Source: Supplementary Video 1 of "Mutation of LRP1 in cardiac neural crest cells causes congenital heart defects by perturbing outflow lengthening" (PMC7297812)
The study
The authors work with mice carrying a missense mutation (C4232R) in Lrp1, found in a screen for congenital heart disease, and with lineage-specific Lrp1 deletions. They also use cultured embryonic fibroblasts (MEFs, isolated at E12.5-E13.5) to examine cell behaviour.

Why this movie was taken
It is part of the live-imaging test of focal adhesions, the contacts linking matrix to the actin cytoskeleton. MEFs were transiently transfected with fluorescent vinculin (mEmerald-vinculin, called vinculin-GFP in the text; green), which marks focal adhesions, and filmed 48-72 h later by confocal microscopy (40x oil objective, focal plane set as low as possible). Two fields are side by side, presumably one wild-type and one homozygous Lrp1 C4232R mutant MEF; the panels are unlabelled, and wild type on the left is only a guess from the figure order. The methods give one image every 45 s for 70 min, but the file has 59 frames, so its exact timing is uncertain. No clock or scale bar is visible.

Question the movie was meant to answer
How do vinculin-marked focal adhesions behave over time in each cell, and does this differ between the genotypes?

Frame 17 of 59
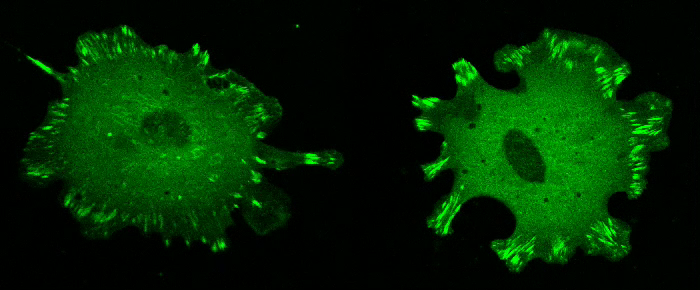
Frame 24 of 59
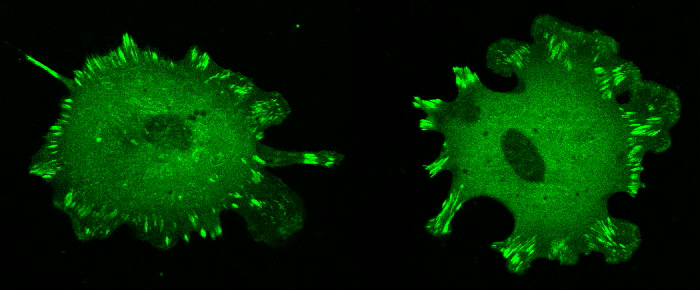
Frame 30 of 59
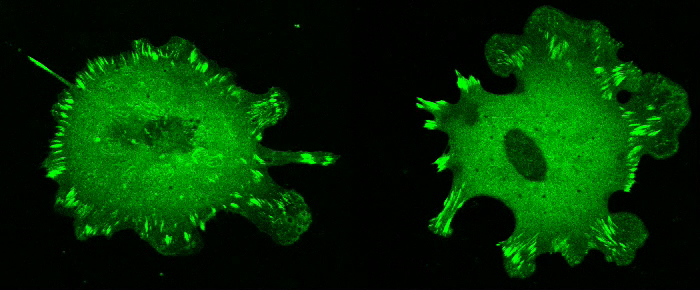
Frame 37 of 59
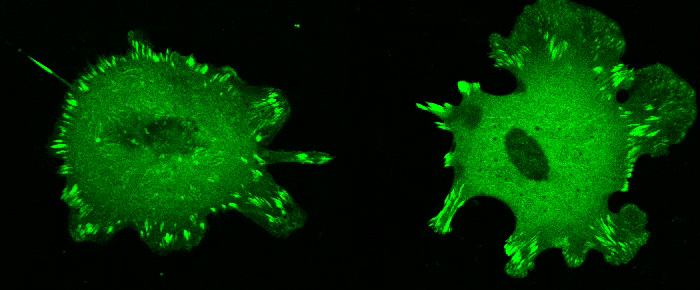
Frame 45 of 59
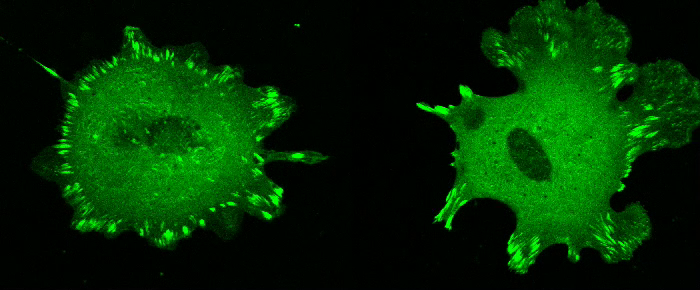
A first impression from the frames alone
Two lobes of one cell close around a cell-free gap that persists as a hole. Seen: the open notch between the upper and right lobes narrows around frames 17-22. From about frame 22-24 it appears as a small void, about as dark as the background, between the lobes, and it can still be made out, smaller, near the end. Inference: the cell touches itself and may fuse, overlap or adhere around the gap. Self-contact and self-fusion of one cell's lamellae have been described in other cultured cells. What is unusual here is that the enclosed hole lasts so long while both lobes remodel, with plaques beside it. The notes do not mention it. It could also be a deep notch whose outer bridge is very thin.

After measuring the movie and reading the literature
One cell's lobes meet and trap a hole
In one cultured mouse fibroblast, two neighbouring lobes grow into contact and enclose a small patch of bare dish that stays visible, in nearly the same place, to the end of the movie.

What could not be tested comes first. With one vinculin marker, one focal plane and one event in one of two cells, this movie cannot say whether the lobes fuse, overlap or merely press together, nor whether the Lrp1 mutation matters.

The event itself is clear. In the right-hand cell, which the movie description names as the mutant, an open notch separates the upper and right lobes through frame 21. The tips meet at frames 22-23, where the bridge is still weak. From frame 24 to 45 the bridge is as bright as the lobe in all 22 frames. The enclosed patch is nearly as dark as empty dish in 38 of 38 frames to the end, and none was enclosed in the 21 frames before. Because it begins as open background it is not a vacuole. The one other deep notch I measured in this cell stays open in 11 of 11 sampled frames.

The hole does not simply shrink. It becomes almost round by frame 33, enlarges from 122 to 168 pixels between frames 39 and 40, and ends at 53 pixels, without moving far.

At the seam, pixels held by the right lobe brighten from 55 to 84 at frame 25, while the lobe elsewhere dims, and return to about 42 by frame 34. A sharp edge inside the joined area moves back over the same period. The upper lobe's margin therefore entered and left ground the other lobe held. That fits one sheet sliding over the other, my leading guess at about 50%, but also one sheet pushing the other aside.

Two checks went against sliding. Brightness in the contact zone does not add up. And the edge, measured away from the hole, does not predict hole size (Spearman -0.02 over 36 frames), so my earlier reading that the margin opens and closes the hole is withdrawn. Why the hole enlarges at frame 40 is unexplained.

The wild-type cell forms a dim pocket that breaks into small spots displaced inward, resembling fluid uptake.

The paper uses the movie only for adhesion turnover. Its figure shows this cell before the hole forms; neither the passages read nor the supplements mention it. The nearest opened paper describes toxin-induced tunnels through endothelial cells that reseal by lamellipodia-like extensions. What remains new is one hole made instead by lobes closing a notch in a fibroblast. Searches were narrow, and remembered self-contact work was not found. I judge it a real but modest instance of self-contact.

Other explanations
Edge-to-edge abutment, one lobe pushing the other aside (about 30%). For: non-additive brightness, edge and area unrelated. Against: none decisive; entry into occupied pixels fits displacement too.
Membrane fusion, complete or at one point (about 15%). For: no gap resolved in f24-45, bridge as bright as the lobe. Against: a lasting internal edge and a dim groove (27-35 grey levels) along the seam later. Point fusion is not excluded.
Deep notch still open through an unresolved slit (about 3%). For: weak bridge at f22-23, and thinning after f45. Against: bridge at least 10 times background in 36 of 36 frames from 24.
Fluid vacuole inside cytoplasm (under 2%). Against: starts as open notch; background-dark and fixed in 38 of 38 frames.
Compression, focus or display artefact (under 1%). Against: local and continuous.
Effect of the Lrp1 mutation: cannot tell, 1 cell per genotype.

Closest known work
PMC5490010 (opened by keyword passages) is the nearest opened: transcellular tunnels through single endothelial cells, edged by an actomyosin cable and closed by lamellipodia-like extensions. Same: a hole through one thin cell that later closes down. Differs: those open inside an intact sheet, induced by toxin; here lobes close a notch in a fibroblast not treated this way. What is left as new is only this route in this cell, 1 event.
PMC8185649 (opened by keyword passages): WAVE complex at the curved edges of such tunnels, with sealing. Same geometry; differs in cell, origin and marker.
PMC8355319 (abstract only): most macropinosomes form by collision of adjacent ruffles of one cell. Same: a cell's sheets meeting. Differs: fluid is taken up; closer to the left-cell pocket.
PMC5988567 (abstract only): adhesions disassemble where two neural crest cells collide. Differs: two cells, not self-contact.
Epithelial self-contact eliminated by membrane fusion (Sumida and Yamada) is remembered, not found by search; a lead only.

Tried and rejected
Additive brightness as proof of overlap: failed. Idea that the hole opens and closes as the upper margin falls back and advances: I first read this from rows 83-88, which cut through the hole itself when it enlarges; measured above the hole it fails overall (Spearman -0.02, 36 frames; +0.39, 31 frames; f40-59 +0.08 and +0.74 with the edge moving about 1 px in rows 79-83), so it is withdrawn. Automatic edge calls in some frames are noisy and jump. Whole-frame hole count at thresholds 12-25: many dim false patches in the faint left lamella, unusable for comparing cells (output truncated at frame 45). Left-cell pocket as a true repeat: its darkest spots are mostly 8-15 grey levels in f7-20, above background, and it breaks into small dark spots displaced inward in f20-25. From frame 39 the cell reaches the frame edge; handled by padding. Plaque growth as an effect of the hole: not tested.

